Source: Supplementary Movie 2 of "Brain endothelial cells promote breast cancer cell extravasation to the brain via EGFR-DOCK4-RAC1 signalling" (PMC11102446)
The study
The authors ask how brain-homing human triple-negative breast cancer cells (MDA-MB-231/Brain) interact with brain endothelial cells, and test what DOCK4, an activator (GEF) of the small GTPase RAC1, does in the cancer cells.

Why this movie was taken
It is a representative in vitro intercalation assay, in which cancer cells are seeded onto a confluent monolayer of human brain endothelial cells (hCMEC/D3, unlabelled, seen in phase contrast) and followed by time-lapse with a 20× objective. Green marks the cancer cells; the methods give LifeAct-GFP (an F-actin label) for this assay, but the shRNA vectors also carry EGFP. Left panel: control shRNA ("Non silencing"). Right panel: stable DOCK4 knockdown ("DOCK4 sh2"). The printed clock runs from 0 to 300 min over 6 frames; the methods state imaging every 30 min, so the file probably shows only some of the time points. The scale bar is unlabelled in the movie; it is 20 µm in the matching figure stills.

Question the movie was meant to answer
Do the shape of the cancer cells and their position relative to the endothelial monolayer change over 5 h, and does this differ between control and DOCK4-depleted cells?

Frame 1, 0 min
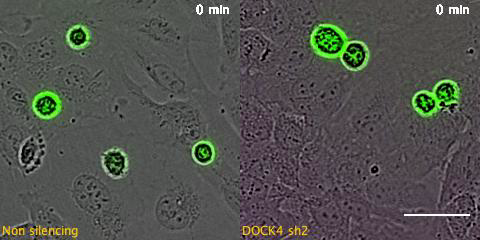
Brain-homing breast cancer cells have settled on a sheet of brain endothelium but have not yet entered it. In vivo, this endothelium lines brain capillaries, joined by tight and adherens junctions. To cross it, a metastatic cell attaches, spreads and inserts between endothelial cells, a step called intercalation. In other work, breast cancer cells were also taken into and through brain endothelial cells (PMC6433661). Lamellipodial protrusion in the parental MDA-MB-231 line involves RAC1 and WAVE2 (PMC3180068), which drives branched actin through Arp2/3. DOCK4 loads RAC1 with GTP, so the knockdown asks whether cancer cells lacking this activator can still spread and insert.

At time zero, the GFP-marked cells in both conditions are mostly round with bright phase halos, showing that they stand tall above the thin, flat endothelial cells, whose nuclei and granular cytoplasm are visible around them. The control cells sit singly, and one has a slightly ragged edge, perhaps early ruffling or blebbing. The knockdown cells sit as two touching pairs, which could make neighbour contact a confounder. The GFP signal cannot be read purely as F-actin, since the shRNA vector may also supply EGFP. A shrunken, unlabelled, granular cell in the control field is possibly a dying cell. The two groups thus start from a similar rounded state, so any DOCK4 effect should appear later.

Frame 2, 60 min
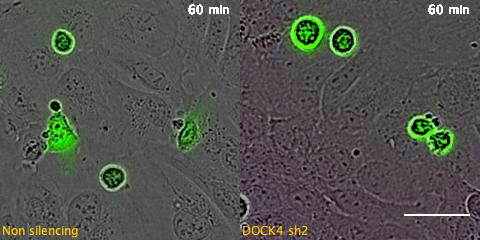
Two of the four control cancer cells have begun to flatten onto or into the endothelial layer, while all four DOCK4-depleted cells remain rounded above it. The two responding control cells have lost most of their phase halo, so they no longer stand tall, and each extends a faint, thin GFP-positive sheet from one side. This looks like a lamellipodium, the kind of protrusion RAC1-driven branched actin typically builds, though RAC1 activity is not measured here. Losing the halo fits early intercalation, but spreading on top of the endothelium would look similar. The other two control cells are still round, so the response is not synchronous.

In the knockdown, the upper pair has separated yet both cells keep bright halos, so contact with a neighbour alone does not explain their rounding. The lower pair has turned and moved roughly 10 µm farther from the upper pair, so a shift of the whole field cannot explain it. The pair may be rolling on loose attachments, creeping without a broad sheet, or riding on endothelium that moves locally; one cell has a rougher edge. Slower adhesion could also produce the lack of spreading.

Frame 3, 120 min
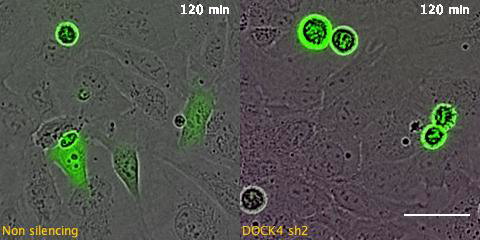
Three of the four control cells have now changed shape on the endothelium, while all four DOCK4-depleted cells remain rounded on top. The newest responder, round at 60 min, has become a tapered spindle without a full halo, so the change took under an hour; its long sides still have bright phase edges, so it has elongated but remains thicker than the monolayer. The right-hand control cell is now elongated and so flat that its outline nearly merges with the monolayer, which favours intercalation, though side views would be needed to exclude thin spreading on top. The strongly GFP-positive cell has drawn out a long taper, yet a small, bright-rimmed, GFP-positive oval stands at its other end, against the granular unlabelled neighbour. This may be a raised, unspread part of the cell or a separate fragment. The remaining control cell probably has yet to engage the endothelium.

The knockdown cells are not inert: the upper pair touches again, the lower pair has shifted and turned together, and one of its cells has a rough, knobbly margin. Their cortex thus still seems active, but it builds no broad sheet, as expected if RAC1 activation is too weak; poor adhesion remains possible. The granular unlabelled control neighbour has widened, so calling it dying is less secure.

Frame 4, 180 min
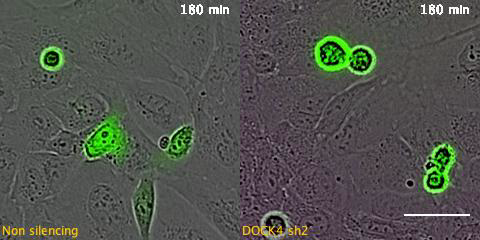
Control cells stay engaged with the endothelium, but their flattening now looks dynamic and partly reversible. The strongly GFP-positive cell has repolarised: its earlier taper and the raised oval at its other end are gone, and a ragged, thin sheet fans out opposite a sharply defined rear. It has moved roughly 20 µm against the shift of the surrounding endothelium, so this is probably active crawling, with branched actin pushing the front and myosin contraction retracting the rear. The spindle cell remains slender without a full halo; its bright side margins show that it is still thick, so whether it is wedged into the sheet or lies on it is unclear.

The right-hand control cell has contracted into a compact oval, leaving a faint GFP-positive sheet on one side. This weakens my earlier reading of its flatness as intercalation; it may have been spreading on top or probing the layer. The fourth control cell is still round.

All four DOCK4-depleted cells still lack a broad sheet. The lower pair is pressed together and slightly deformed, while the upper pair keeps its halos. Each pair shifted along with nearby unlabelled bodies, so their displacement in this interval is not evidence of migration.

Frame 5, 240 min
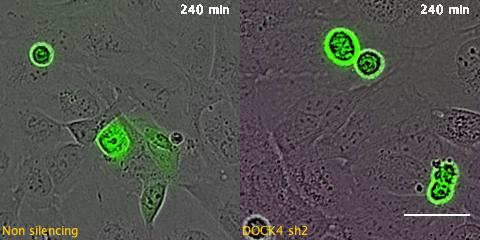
The control cells are cycling between spreading and contraction rather than flattening once and staying put. The right-hand cell, a compact oval an hour ago, has re-spread into a broad, thin GFP-positive sheet with no halo, its edges blending into the endothelium. Its contraction was therefore temporary, probably because adhesion and protrusion outpaced myosin-driven tension again. Close intercalation is plausible once more, but a thin sheet on top would look similar. Meanwhile the strongly GFP-positive cell has pulled in much of its fan and become compact and squarish with a brighter edge, while the spindle has shortened and widened. These three cells now lie close together; the fourth remains round.

All four DOCK4-depleted cells still stand tall with halos and no broad sheet. The upper pair has turned by about 20° while staying in contact, and the lower pair carries small knobs, either blebs or attached debris. Some endothelial borders near the upper pair have changed, but the endothelial nuclei there have stayed in place, so bulk carriage does not explain the turn; rolling on loose attachments or local pushing could. Their persistent rounding makes a brief delay less likely, but cannot separate weak protrusion from weak adhesion.

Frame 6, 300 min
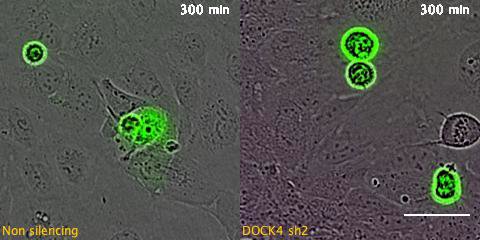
The three engaged control cancer cells have probably all converged into one site, still entangled with the endothelium. The strongly GFP-positive cell has moved toward its neighbours and is broad and almost halo-free, with a smaller, compact, bright-rimmed GFP-positive body against or over it. A faint, thin sheet extends beside it, its edges blending into the endothelium. The cluster holds about as much GFP signal as the three cells did an hour ago, so none seems to have left. The sheet is as dim as the former spindle and is probably that cell newly spread, while the compact body may be the right-hand cell contracted again; overlap keeps both assignments tentative. Stretched, unlabelled edges beside the cluster suggest endothelial cells being pulled or retracting, perhaps a local opening, although no gap is proven. The fourth control cell never engaged.

No DOCK4-depleted cell has made a broad sheet. The upper pair rotated and kept its halos, and the lower pair compacted into one oval outline. A nearby unlabelled cell has rounded up with a thin process, probably retracting or entering mitosis.

Over 5 h, three of four control cells but none of four knockdown cells spread or elongated, consistent with DOCK4 promoting protrusion. However, the sample is small, and RAC1 activity and depth were not measured.

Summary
Cancer cells enter an endothelial layer by attaching, pushing out actin-rich protrusions and inserting between, or sometimes into, endothelial cells (PMC6433661). DOCK4 is thought to support this by activating RAC1, which drives branched actin through WAVE and Arp2/3. In endothelial cells, DOCK4 was needed for RAC1 and CDC42 activation and for protrusive activity (PMC4507007).

At 0 min, all cancer cells in both conditions stood rounded on the endothelium. By 60 min, two of four control cells had lost most of their halos and extended thin GFP-positive sheets. By 120 min a third had become a spindle, still slender at 180 min but with bright edges that show it was not flat. Control cells then alternated between shapes: one contracted to an oval at 180 min and re-spread by 240 min, while another crawled roughly 20 µm across the endothelium, fanned out and then compacted. This probably reflects competition between protrusion, adhesion and myosin tension. By 300 min, these three cells had probably converged beside stretched, unlabelled, probably endothelial edges; the fourth stayed round.

All four DOCK4-depleted cells kept bright halos and made no broad sheet. They touched, turned and shifted. Between 120 and 180 min they moved with their surroundings, but in the first hour the two pairs moved roughly 10 µm apart, and between 180 and 240 min the upper pair turned over nearly stationary endothelium. Rolling on loose attachments, creeping without a sheet or, for the lower pair, local carriage could explain this.

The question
The movie answers this partly. Shape clearly differs: three of four control cells spread or elongated, beginning by 60 min, while no knockdown cell did by 300 min. The 60, 180 and 240 min frames show this best. Position relative to the monolayer is less certain. Halo loss and edges blending into the endothelium at 240 min suggest some control cells lie low and perhaps intercalate, but thin spreading on top could look similar without depth information. The knockdown cells' halos indicate that they remain above the layer. The result fits DOCK4 promoting protrusion, but weak adhesion to endothelium could also explain it. A general inability to spread or survive is less likely: in the paper's growth movie, on an apparently bare surface, many DOCK4-depleted cells are elongated, about as many as in the control, and the culture fills over three days. That movie does not exclude a delay within the first hours. RAC1 activity was not measured, the sample is small, and no rescue is shown.

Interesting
First, the three responding control cells gather at one site between 180 and 300 min. They may share a permissive or weakened endothelial spot, attract one another, or meet by chance. The gathering is clear, although which cell is which at 300 min is not, and the cause is unknown. Tracking many cells at low and high density, with labelled VE-cadherin, would separate these.

Second, an angular, unlabelled, probably endothelial cell beside the strongly GFP-positive control cell looks drawn out and pointed at 240 min, and similar stretched edges lie there at 300 min. The cancer cells may be pulling on it, or it may be retracting by itself. A lasting gap would be unexpected, since four breast cancer lines did not significantly change brain endothelial impedance in other work (PMC6433661). Confidence is low to moderate; traction force imaging with labelled endothelial membranes would test it.

Third, one control cell stays round throughout and resembles the knockdown cells. It may be poorly attached, less viable, low in RAC1 activity, or sitting on an unfavourable site. Its failure to spread is clear, the reason unknown. A RAC1 biosensor, viability dye and detachment assay could distinguish these. Comparing knockdown cells on endothelium and on bare matrix would test whether their failure is specific to the endothelial surface.

